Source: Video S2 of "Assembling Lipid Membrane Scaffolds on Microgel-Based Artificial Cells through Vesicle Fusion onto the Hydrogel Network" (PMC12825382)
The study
The authors make alginate hydrogel particles about 100 µm across in a microfluidic device, as artificial cells, and incubate them with small lipid vesicles of different compositions to test how lipid and gel interact. There are no living cells in this movie.

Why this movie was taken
It follows a population of the gel particles sitting in a solution of vesicles about 120 nm wide, made of equal parts DOTAP (a positively charged lipid) and DOPE (a neutral lipid used in fusogenic mixtures). Alginate is negatively charged, with pores of about 5 nm. The vesicles carry a small amount of rhodamine-labelled lipid, shown in yellow, so yellow reports where labelled lipid is; the gel itself is not described as labelled here. Single-panel confocal fluorescence time-lapse, 49 frames over 8 h (about 10 min apart), with a printed clock in h:min:s. Scale bar 50 µm.

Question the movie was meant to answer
During incubation with these vesicles, where is the lipid signal relative to the gel particles, and do its distribution or brightness, or the particles' size, change over time?

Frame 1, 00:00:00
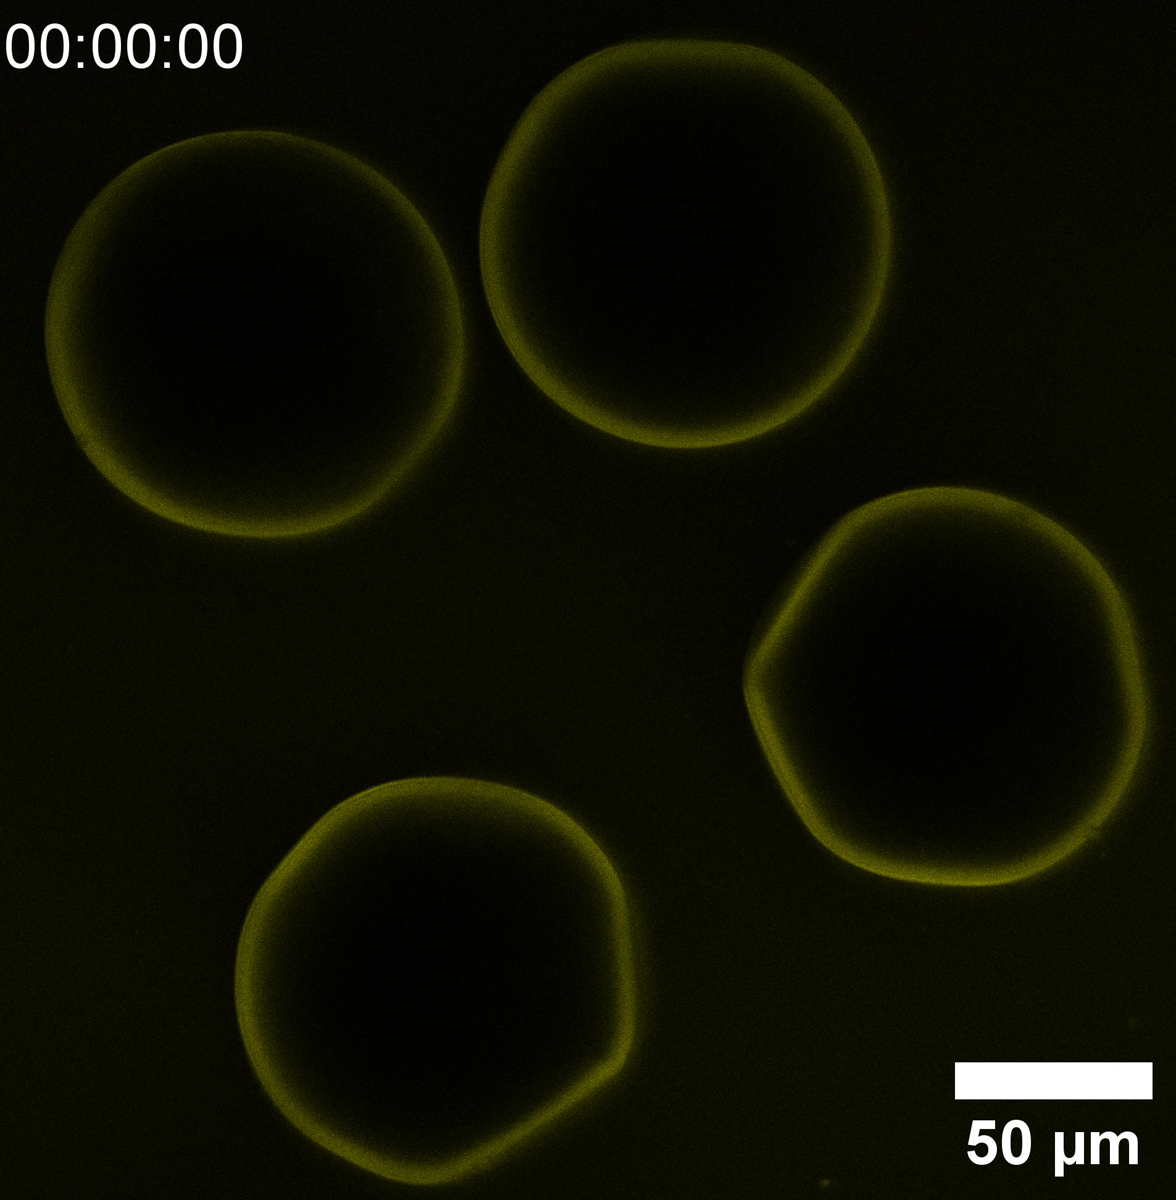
The four alginate particles are artificial cells without a membrane: crosslinked, water-filled networks of negatively charged polysaccharide, each a little over 100 µm across. Around them float vesicles carrying positively charged DOTAP and DOPE, a lipid that favours non-bilayer arrangements and so eases membrane merging. Electrostatic attraction, helped by release of counterions, should draw vesicles onto the gel, but pores of about 5 nm should stop intact 120 nm vesicles from entering. The experiment asks whether lipid stays at this boundary, builds up, or rearranges and moves inward, and whether the gel changes size as its charges are neutralised.

Lipid has already gathered on every particle at clock zero, so binding began before recording. The rhodamine-lipid forms a continuous rim, while the cores are darker than the faintly fluorescent solution, as expected if vesicles are excluded from the gel. The rim fades inward over several micrometres, far thicker than a single vesicle layer. Some lipid may have entered a looser outer gel zone, perhaps after vesicles broke open, though out-of-focus light from the curved surface could also broaden it. The rim cannot show whether vesicles are intact or fused. Two particles have flattened, angular sides, probably set during gelation or handling, and lipid coats these too.

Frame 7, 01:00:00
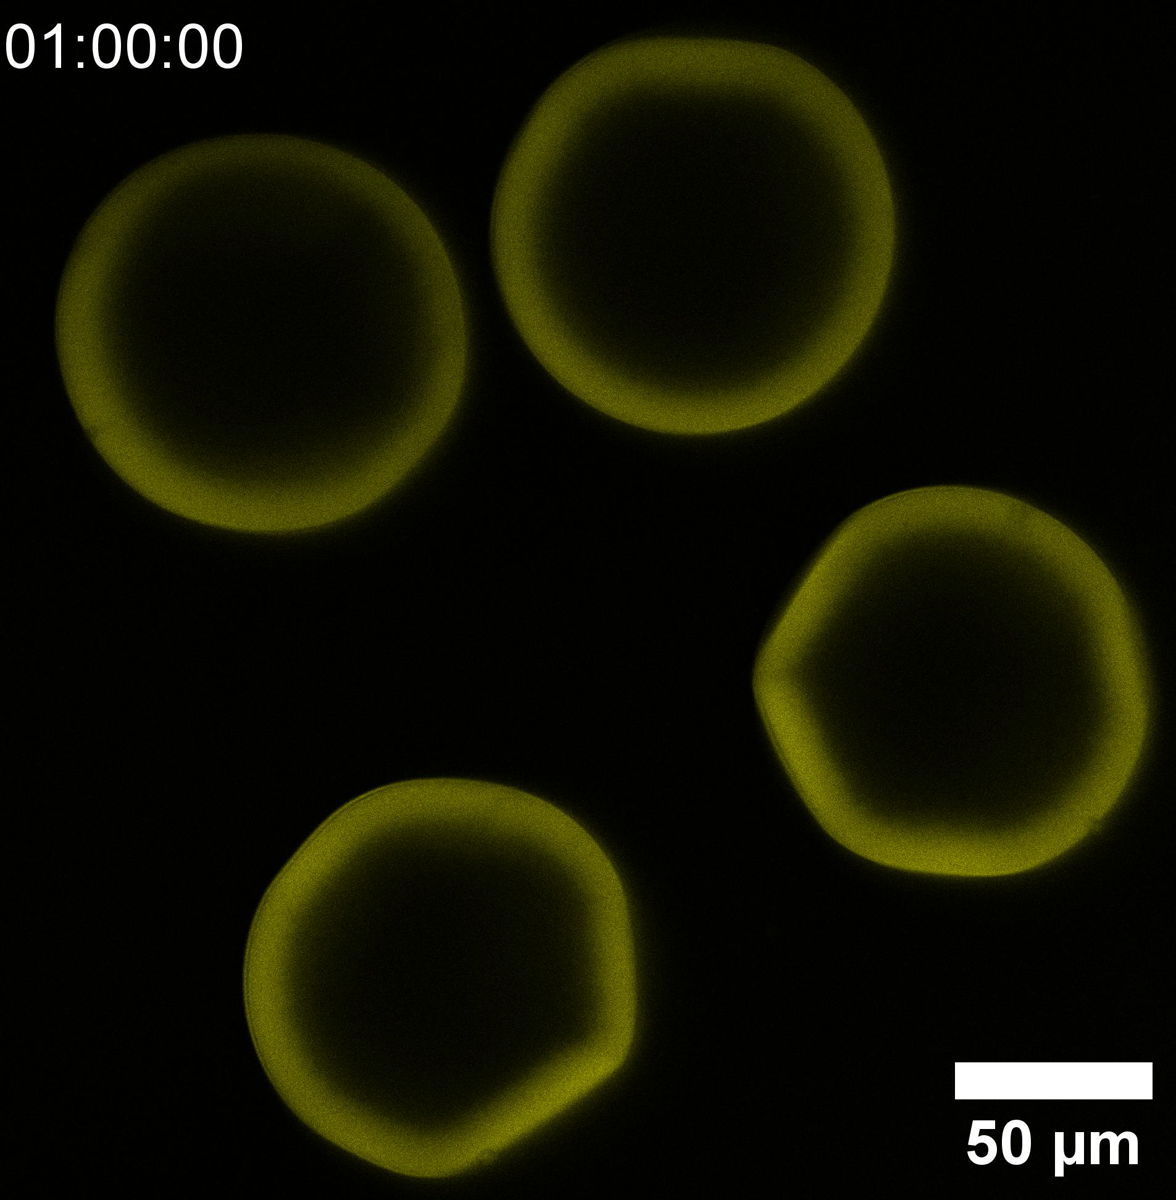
Labelled lipid is moving into the alginate while the solution runs out of it. On all four particles the rim widens steadily inward, from about 5 µm to about 11 µm at half its brightness, and brightens mostly in the first half hour. Blur from the curved surface cannot explain this growth.

The lipid now forms a broad band that grades inward to a dark core, which suggests that cationic lipid binds the outer alginate charges first and later arrivals pass through to free sites deeper in. Intact vesicles should not travel this way: in agarose, vesicles are nearly immobile once pores are smaller than they are, and DOTAP vesicles stick even in pores of about 900 nm (PMC10938137). They probably break open or rearrange into smaller lipid–alginate assemblies, or loosen the network locally; rhodamine cannot distinguish these.

The surrounding solution falls to about a fifth of its starting signal and is now dimmer than the cores, consistent with vesicle depletion by the gel. Each particle also narrows by about 2%, perhaps because charge neutralisation compacts the gel, though focal drift could contribute.

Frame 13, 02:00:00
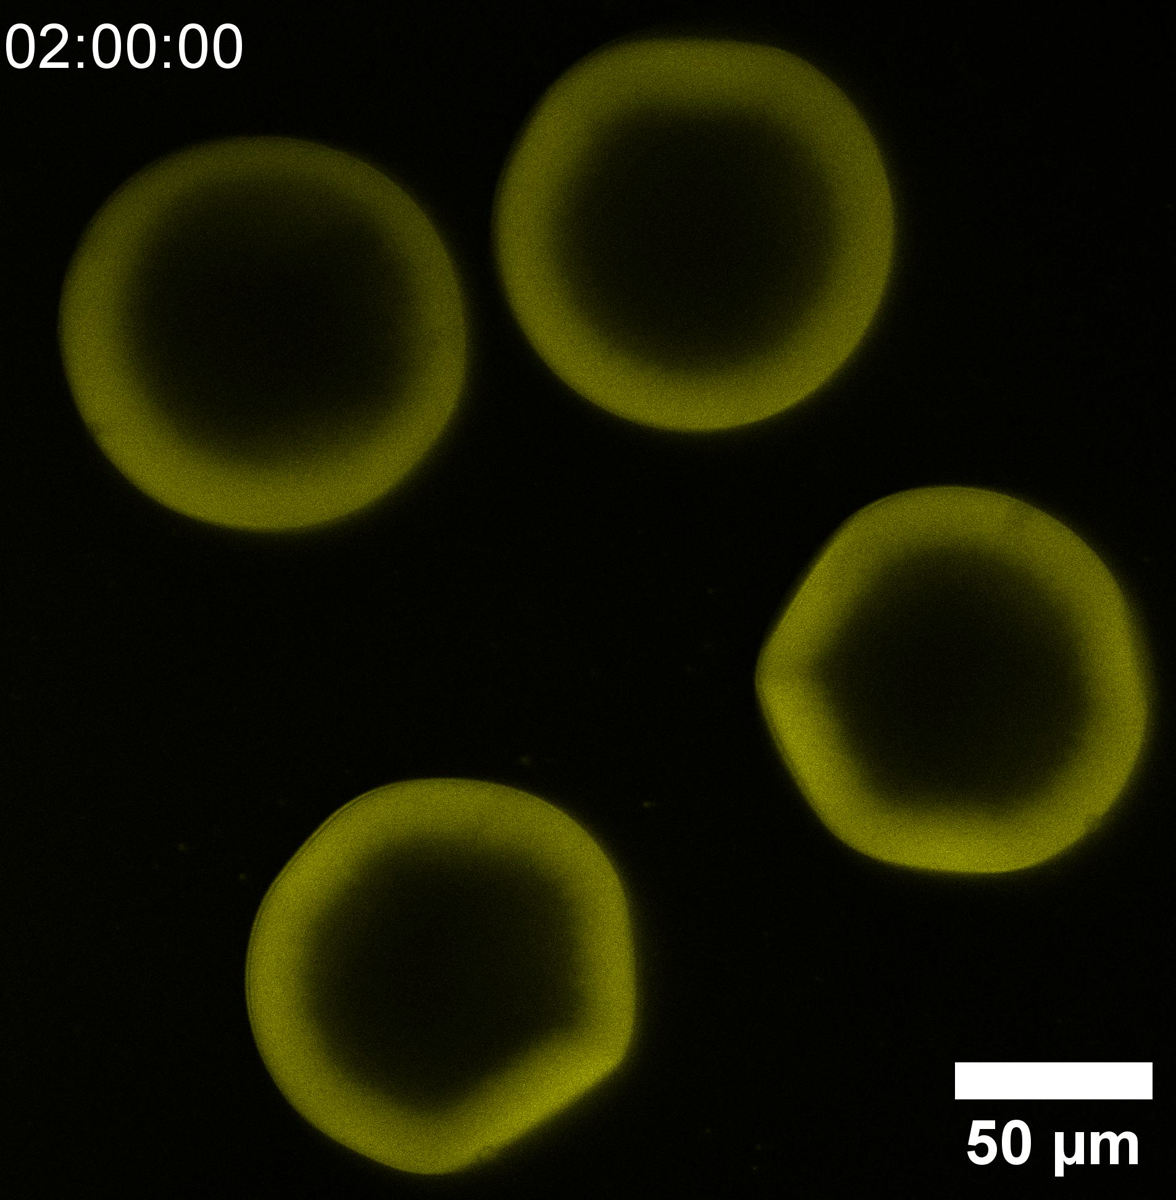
Labelled lipid keeps advancing into the alginate, but more slowly than in the first hour. On all four particles the loaded band deepens gradually from about 11 µm to 14–15 µm, following the flattened sides too, while the core stays dark. Slowing with depth is expected if lipid must cross an already occupied shell to reach free alginate charges, though a falling supply would also slow it.

The outer band brightens by about a fifth while it widens, so its binding sites were not yet full and its total lipid rises: this is not just spreading of lipid already bound. The gel is probably still drawing vesicles from solution, including solution beyond this plane.

The solution does not darken further and regains a little signal, to about a third of its starting level, as a few lipid specks appear near the end. Clustered vesicles or shed lipid–alginate complexes could give both. The particles narrow by about another 1%, in keeping with mild compaction but still close to what focal drift could produce.

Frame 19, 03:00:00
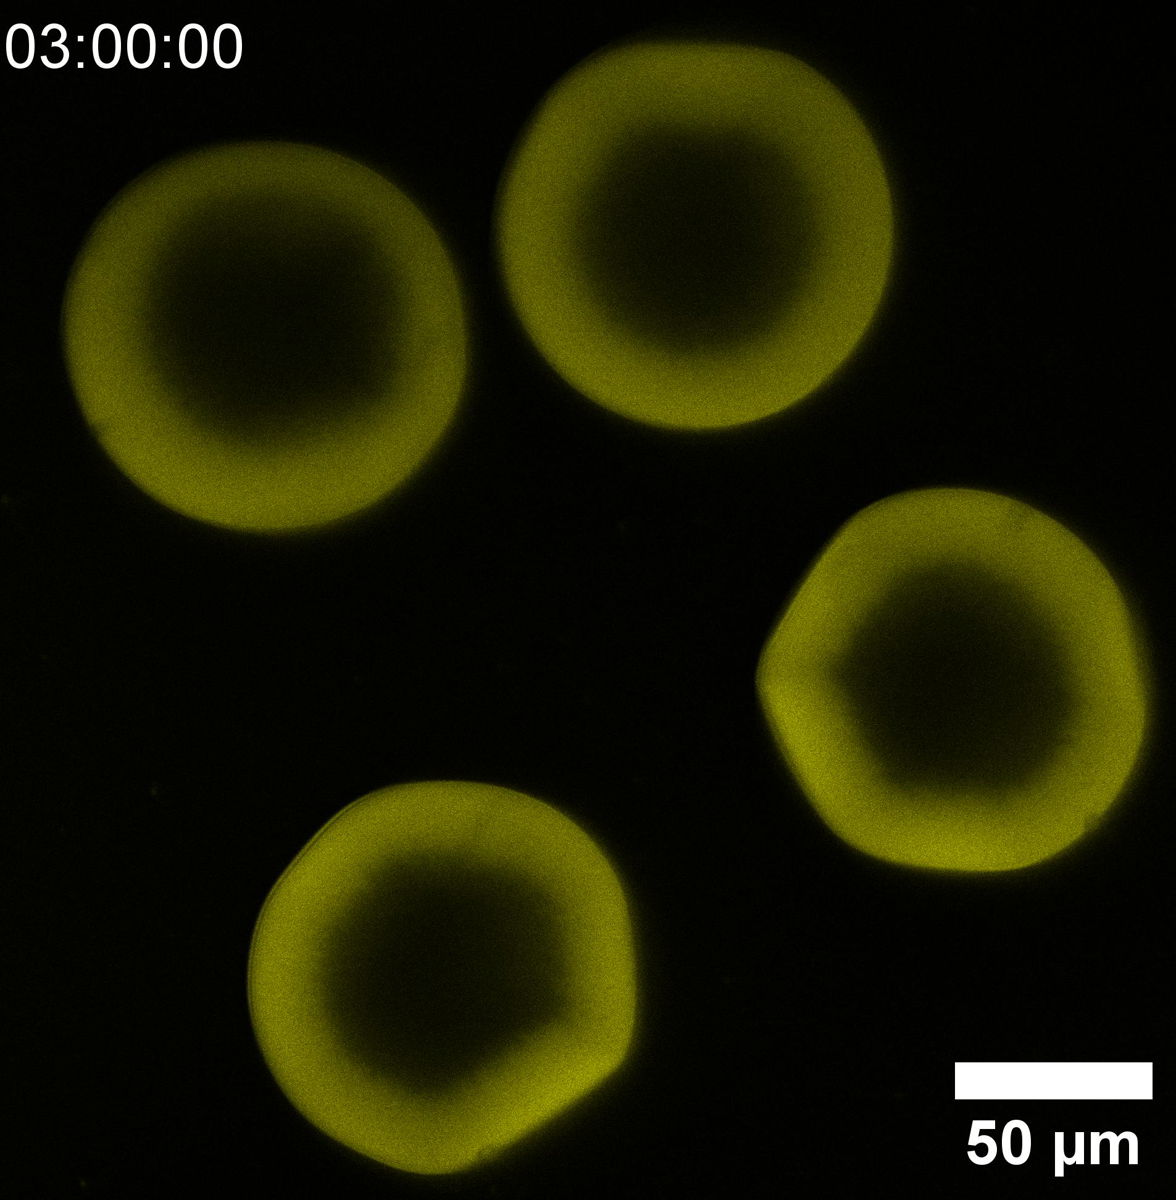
Labelled lipid keeps moving into the alginate, with no sign that uptake has stalled. On all four particles the loaded band deepens steadily from 14–15 µm to about 18–19 µm, as much as in the previous hour, and the dark core shrinks to match. Depths near 11, 15 and 18–19 µm at one, two and three hours roughly follow the square root of time. That would fit lipid crossing an already loaded shell to reach free alginate charges at the front, but other rate limits, including supply, are not excluded.

The outer band brightens by another tenth or so, so gel that is already loaded still takes up lipid while the front moves on. The band is therefore not a finished shell with every site filled. The solution slowly dims again, in keeping with continued uptake, and the few specks do not accumulate.

The particles narrow by at most about another 1%. Any compaction is small, and the flattened sides persist, so the crosslinked network keeps its shape while loading.

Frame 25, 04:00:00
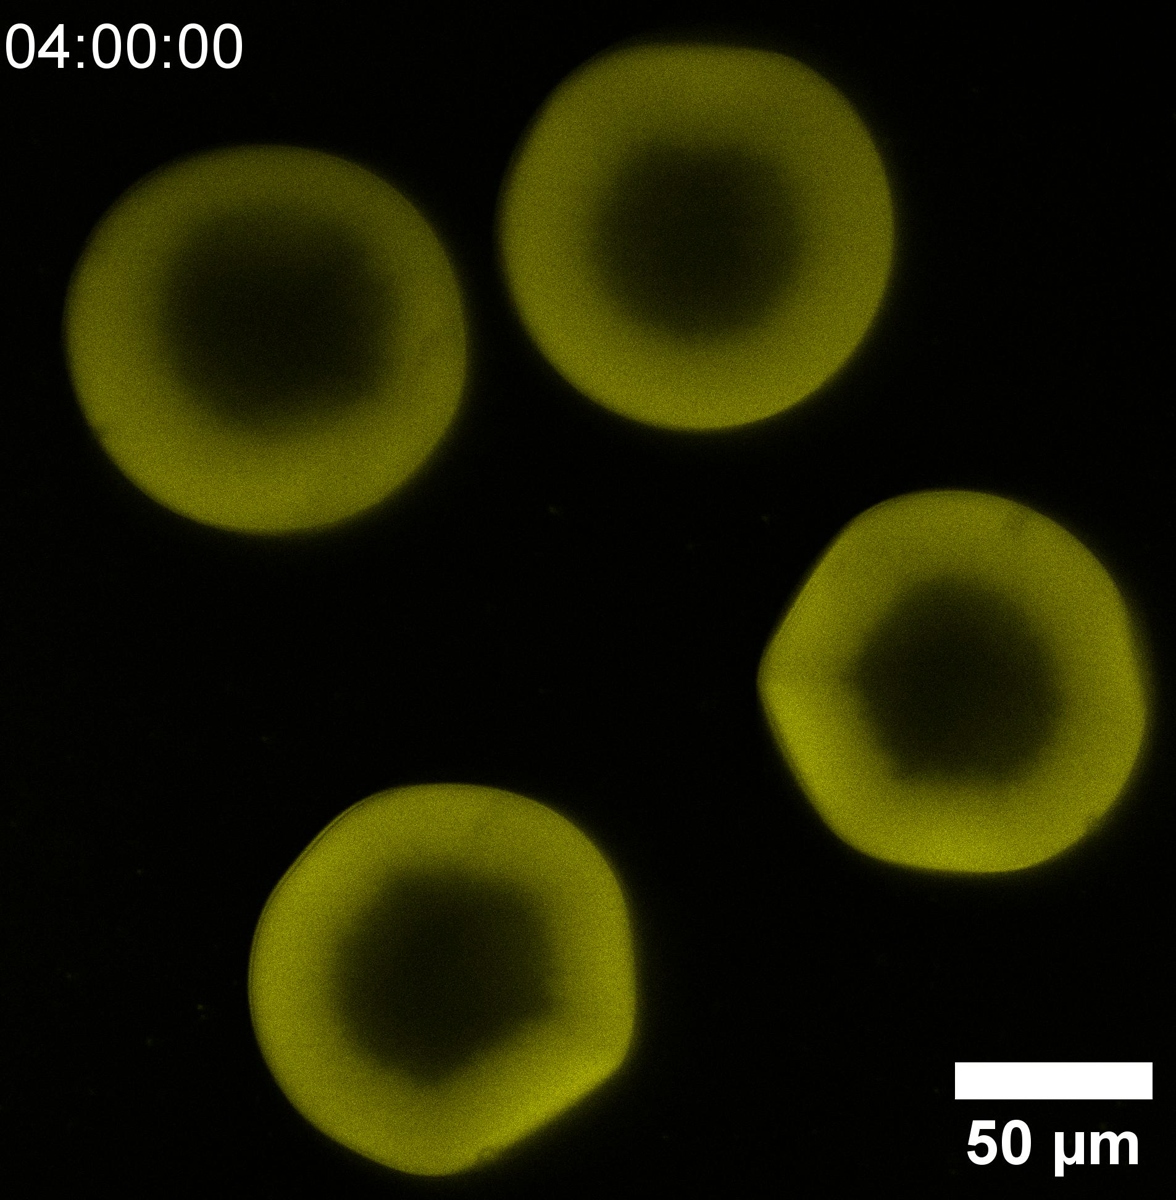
Labelled lipid keeps converting dark gel into loaded gel, at a slightly slower pace. On all four particles the band deepens gradually by about 3 µm, to roughly 21–23 µm, and the dark core shrinks to 55–61% of the particle's width. If the particles load evenly from all sides, that core is about a fifth of the gel volume.

The outer band brightens by about another 5%, so lipid is being added behind the front as well as at it. The depth still roughly follows the square root of time, but that rule is for a flat slab. In a sphere, each further micrometre contains less gel to fill, so a front fed at a steady surface supply should slow less than this. Waning vesicle supply may contribute, as the fading solution would allow; so may lipid spent on topping up the outer gel.

The cores now copy the particles' outlines, with straight fronts beside flattened sides. Particle width changes by only about 0.5%, so deeper loading brings no clear further compaction.

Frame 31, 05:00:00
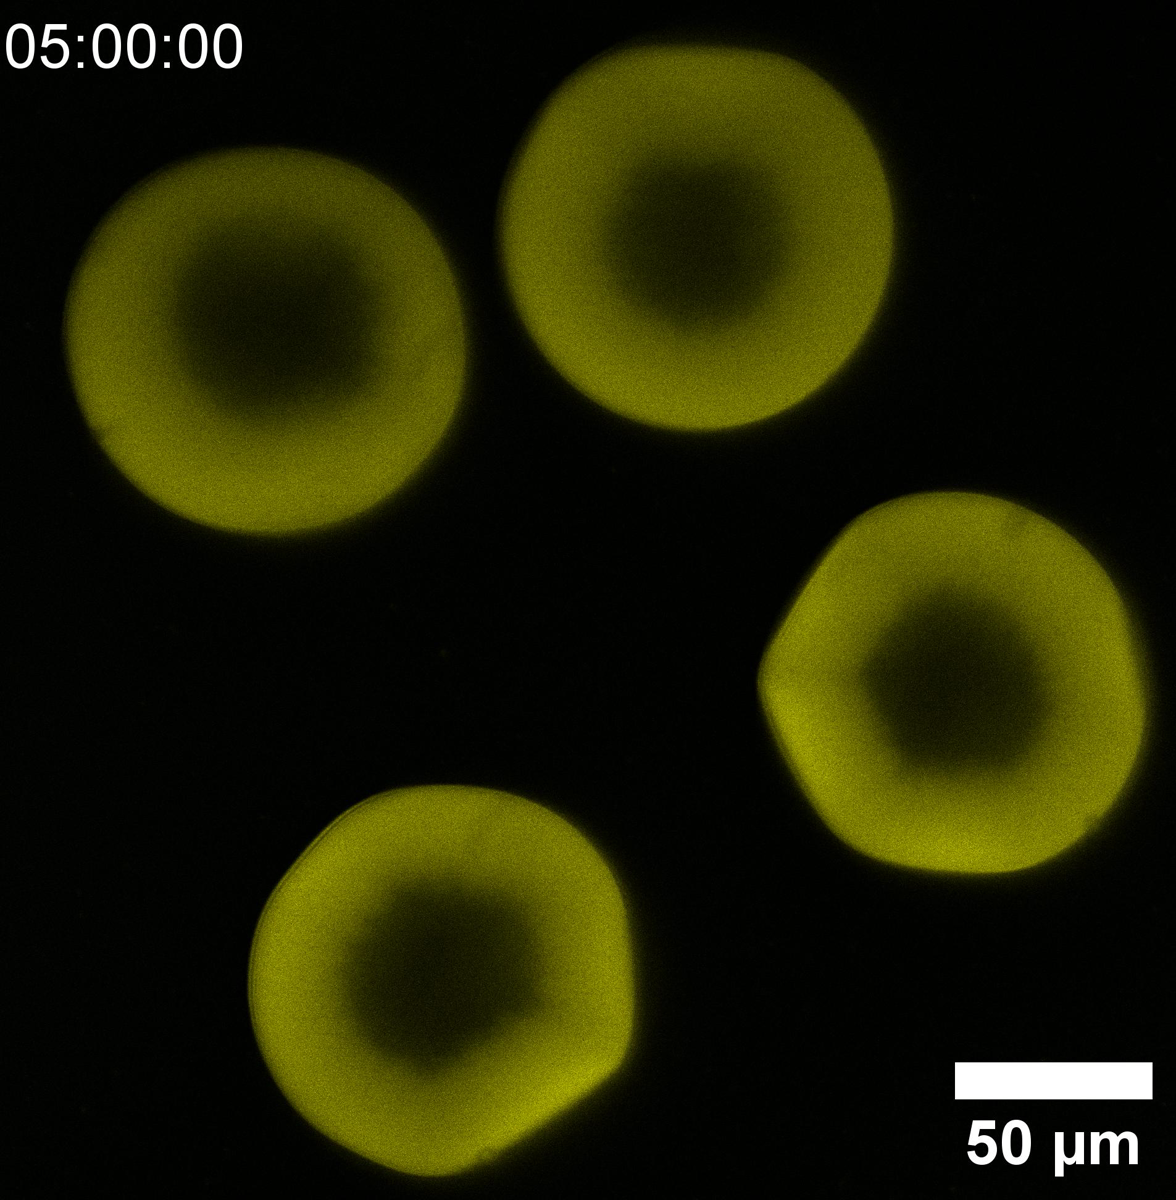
Labelled lipid is still moving inward and filling unloaded alginate, with no burst or stall. On all four particles the band deepens gradually by another 2–3 µm, to about 23–26 µm, and the dark core shrinks to roughly 50–57% of the particle's width, or about a seventh of its volume if loading is even from all sides. The core glow also rises by about a quarter, but the centre remains only about a fifth as bright as the band. That still suggests capture near the front, with a little lipid running ahead or blurred light from loaded gel above and below.

The outer band brightens by about 4% while the front advances. Lipid moving inward from the outer gel cannot produce both gains, so more lipid is probably still entering from a solution that continues to fade. Relief of dye quenching as lipid spreads could mimic part of this.

Particle widths change by only about 0.3% and the flattened sides persist, so any compaction was mostly early and has nearly ended.

